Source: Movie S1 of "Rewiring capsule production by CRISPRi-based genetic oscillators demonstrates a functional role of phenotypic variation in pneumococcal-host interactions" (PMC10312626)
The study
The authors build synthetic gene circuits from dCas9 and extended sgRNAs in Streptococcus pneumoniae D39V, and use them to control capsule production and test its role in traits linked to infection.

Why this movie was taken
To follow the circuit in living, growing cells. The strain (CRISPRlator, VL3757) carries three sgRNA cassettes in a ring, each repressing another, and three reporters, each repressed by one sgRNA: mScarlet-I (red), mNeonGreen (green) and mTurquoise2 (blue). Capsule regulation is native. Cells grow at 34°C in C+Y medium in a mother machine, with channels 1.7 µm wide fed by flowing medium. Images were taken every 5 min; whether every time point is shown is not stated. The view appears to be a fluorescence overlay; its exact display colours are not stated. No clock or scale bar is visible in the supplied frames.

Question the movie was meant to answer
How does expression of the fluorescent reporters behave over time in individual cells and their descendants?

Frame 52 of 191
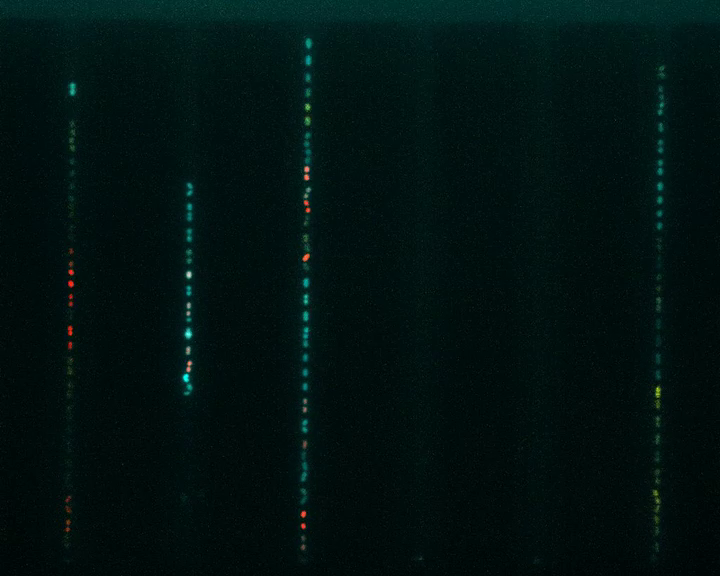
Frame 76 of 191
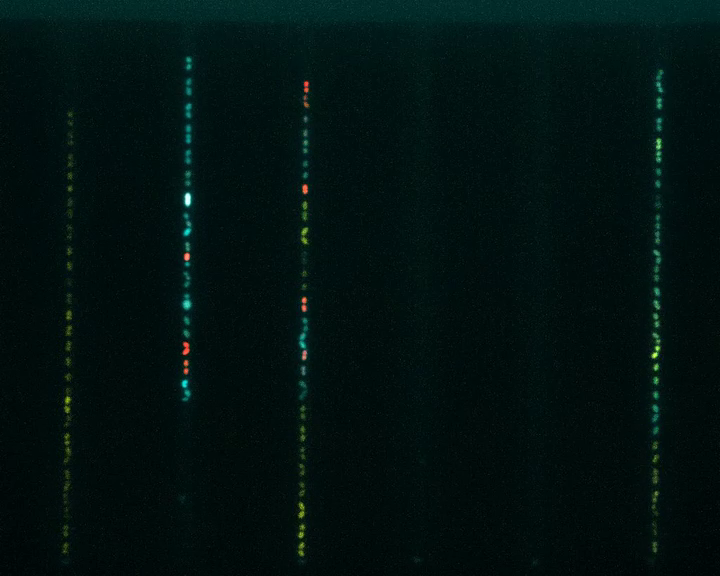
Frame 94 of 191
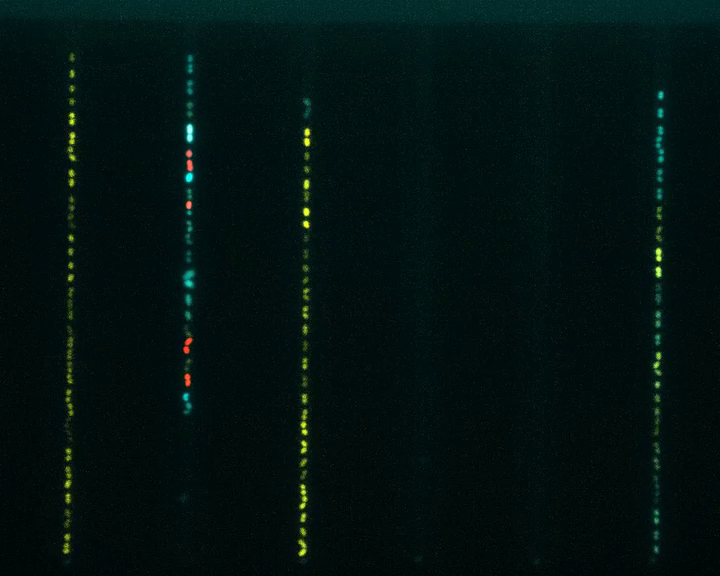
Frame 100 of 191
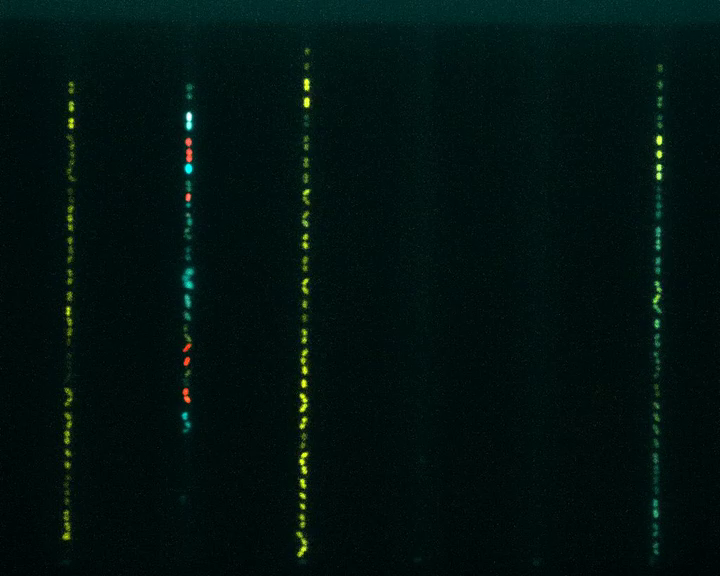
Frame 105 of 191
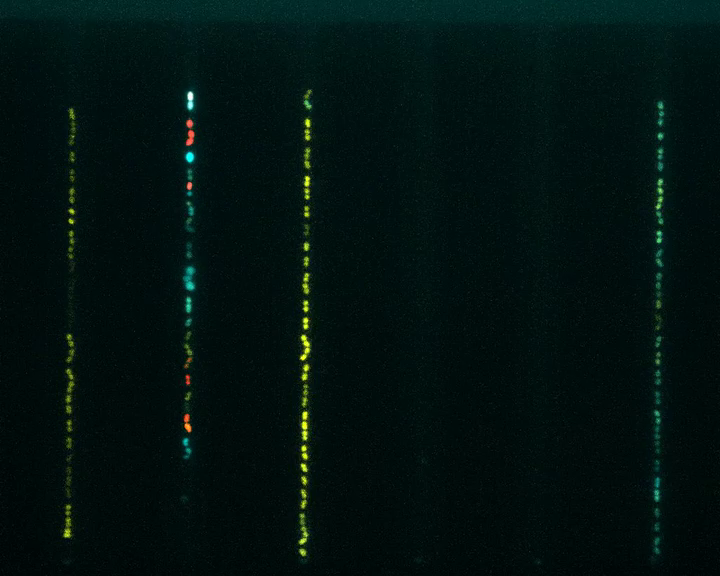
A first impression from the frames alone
A lineage may be turning the ring with one phase nearly silent and the others at falling amplitude. Frames: the chain passes through clear mScarlet-I, then mNeonGreen, fades almost to background while still growing, then shows faint mScarlet-I in a few cells and weak mNeonGreen along its length. A clear mTurquoise2 phase never appears between the two mNeonGreen phases, although its founders were already low in mTurquoise2 by about frame 28. Close-ups around frames 163-173 hint at very faint mTurquoise2, near the visibility limit. Inference: the guide ring may still turn while the mTurquoise2 reporter is lost, mutated or poorly expressed. Alternatively, oscillation amplitude is damping. Repeated circuit parts could favour recombination. If the ring is intact, the dark interval is a hidden phase and this is the nearest thing to a full cycle in the movie.

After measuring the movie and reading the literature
One bacterial lineage cycles without its blue signal
In one of four occupied channels, all descendants of one or two founder bacteria glow red, then green, then go nearly dark while still growing, then glow weakly green again, with no blue phase, perhaps because they stopped making the blue marker while their genetic clock kept running.

Not testable here: DNA sequence, guide levels and regrowth. The cause below is inferred from one lineage.

The observation holds. From about frame 60 channel 1 holds one growing clone from one or two dim founders. It shows red, a strong green wave (mean 32 at frames 90-100), a dark interval at about frames 130-165, and weaker green (9.6 at frame 190) with a few red cells.

Blue is missing. Of detections with green and red off in frames 131-165, 1,141 of 1,151 also lack blue in this lane, against 0 of 82 in lane 3 and 2 of 872 in lane 4. They are repeated views of one clone. Raw blue is about 3 here and 32-38 in those lanes. Blue is not clipped in the overlay; red is, so weak red may be hidden. The dark cells grow, and late green is new: the chain's total rises twelve-fold while the arrested cells' total halves.

Against a clean story: earlier, in frames 61-100, only 91 of 138 such detections lack blue, and partly filled lane 2 gives 30 of 143 and 15 of 43 in its two middle windows.

The founders were already at about half their chain-mates' blue in frame 1. As their clone lengthened seven-fold, total blue rose 2.3-fold, about 1.5-fold after background correction. Dilution dominates; zero synthesis is not proved.

Circuit logic suggests a hidden phase. mTurquoise2 and ext-sgRNA3, which silences green, share site BS3. Green going off and on implies that this guide rose and fell, when a working blue reporter should light up. The genotype puts mTurquoise2 between two P3 promoters, so a deletion could remove it alone. This is untested.

The main rival is an intact ring held at a low state. A simple model allows settled levels of 3-10%, so mutation is not required for darkness. Green's return argues against a settled state, but the dark interval is longer than the model's two-reporter-dark time, which counts against my reading. I put reporter loss with a turning ring at 55%, the rival at 30%. Damping is not shown, since the second wave is cut off while rising.

None of five lanes in the other movie repeats it (7 of 391 detections). All six source figures were viewed; none shows it, though Fig. 1e has smaller later peaks in one cell. Promoter-repeat deletion in a BioBrick repressilator is known. What would be new is watching one lineage go on with a silent reporter. Sequencing the cil locus would decide it.

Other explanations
1. Non-genetic: intact ring held near a low state with all guides partly on (damping, phase noise). About 30%. For: in a simple model without cooperativity and with tight repression the settled level is only 3-10% of maximum, so a dark state is possible without mutation; second green is weak; lane 2 has some dark detections; Fig. 1e shows smaller later peaks in one cell. Against: a settled ring would not send green back up to 30% of its first peak; in the model runs that kept oscillating all three reporters were never dark together; lanes 3 and 4 give 2 of 954 dark among green-and-red-off detections. The model is deterministic and was not fitted.
2. Heritable fault elsewhere holding blue down. About 8%. Permanently-on ext-sgRNA2 should leave green on, against the green-off interval. Loss of the whole cil insert including sgRNA6 should leave red on; loss of dCas9 should leave everything on. Neither is seen.
3. Weakened reporter with a tiny real blue pulse. About 5%. C 3.1 in the dark interval is above the green-phase value but near empty-channel level, and autofluorescence or unmixing error would do.
4. Display, focus, bleaching, compression. About 2%; same-frame lanes and the bright arrested cells argue against it. Weakness of red alone may be clipping.
5. Late green inherited from arrested cells: rejected.

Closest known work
Nearest: PMC2991278 (opened in part): engineered E. coli circuits lose function by deletion between repeats, and a BioBrick repressilator repeatedly had a deletion between homologous tetR promoters; its function over time could not be measured. Same: ring oscillator, repeated promoters, loss by recombination. New here, if real: one lineage watched through a further green wave with a single reporter silent, on a chromosome; the recombination is not shown here. PMC7265303 (opened in part): E. coli CRISPRlator, three colours, heritable phase; no silent reporter in passages read. PMC10656556 (opened in part): published version of the source. PMC12479964 (not opened, abstract only): circuit decay by mutation. Searches 22, 30, 32, 33 found nothing closer.

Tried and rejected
Late green from arrested cells: rejected. Focus loss or bleaching: rejected. Whole-cil loss, dCas9 loss, constitutive ext-sgRNA2: rejected by circuit logic, not by experiment. Missing red as special to this lane: rejected, lane 4 also goes blue to green with scattered red streaks. Measured damping: not established. Zero blue synthesis in the founder: narrowed, total blue rose 2.3-fold uncorrected. Low fixed point as impossible: withdrawn, the model allows a dark settled state, so the rival was raised from 25% to 30%. The model's all-dark score uses each run's own maximum and is not informative for damped runs. The first census counted false peaks in unfilled parts of lanes; a check restricts rows.

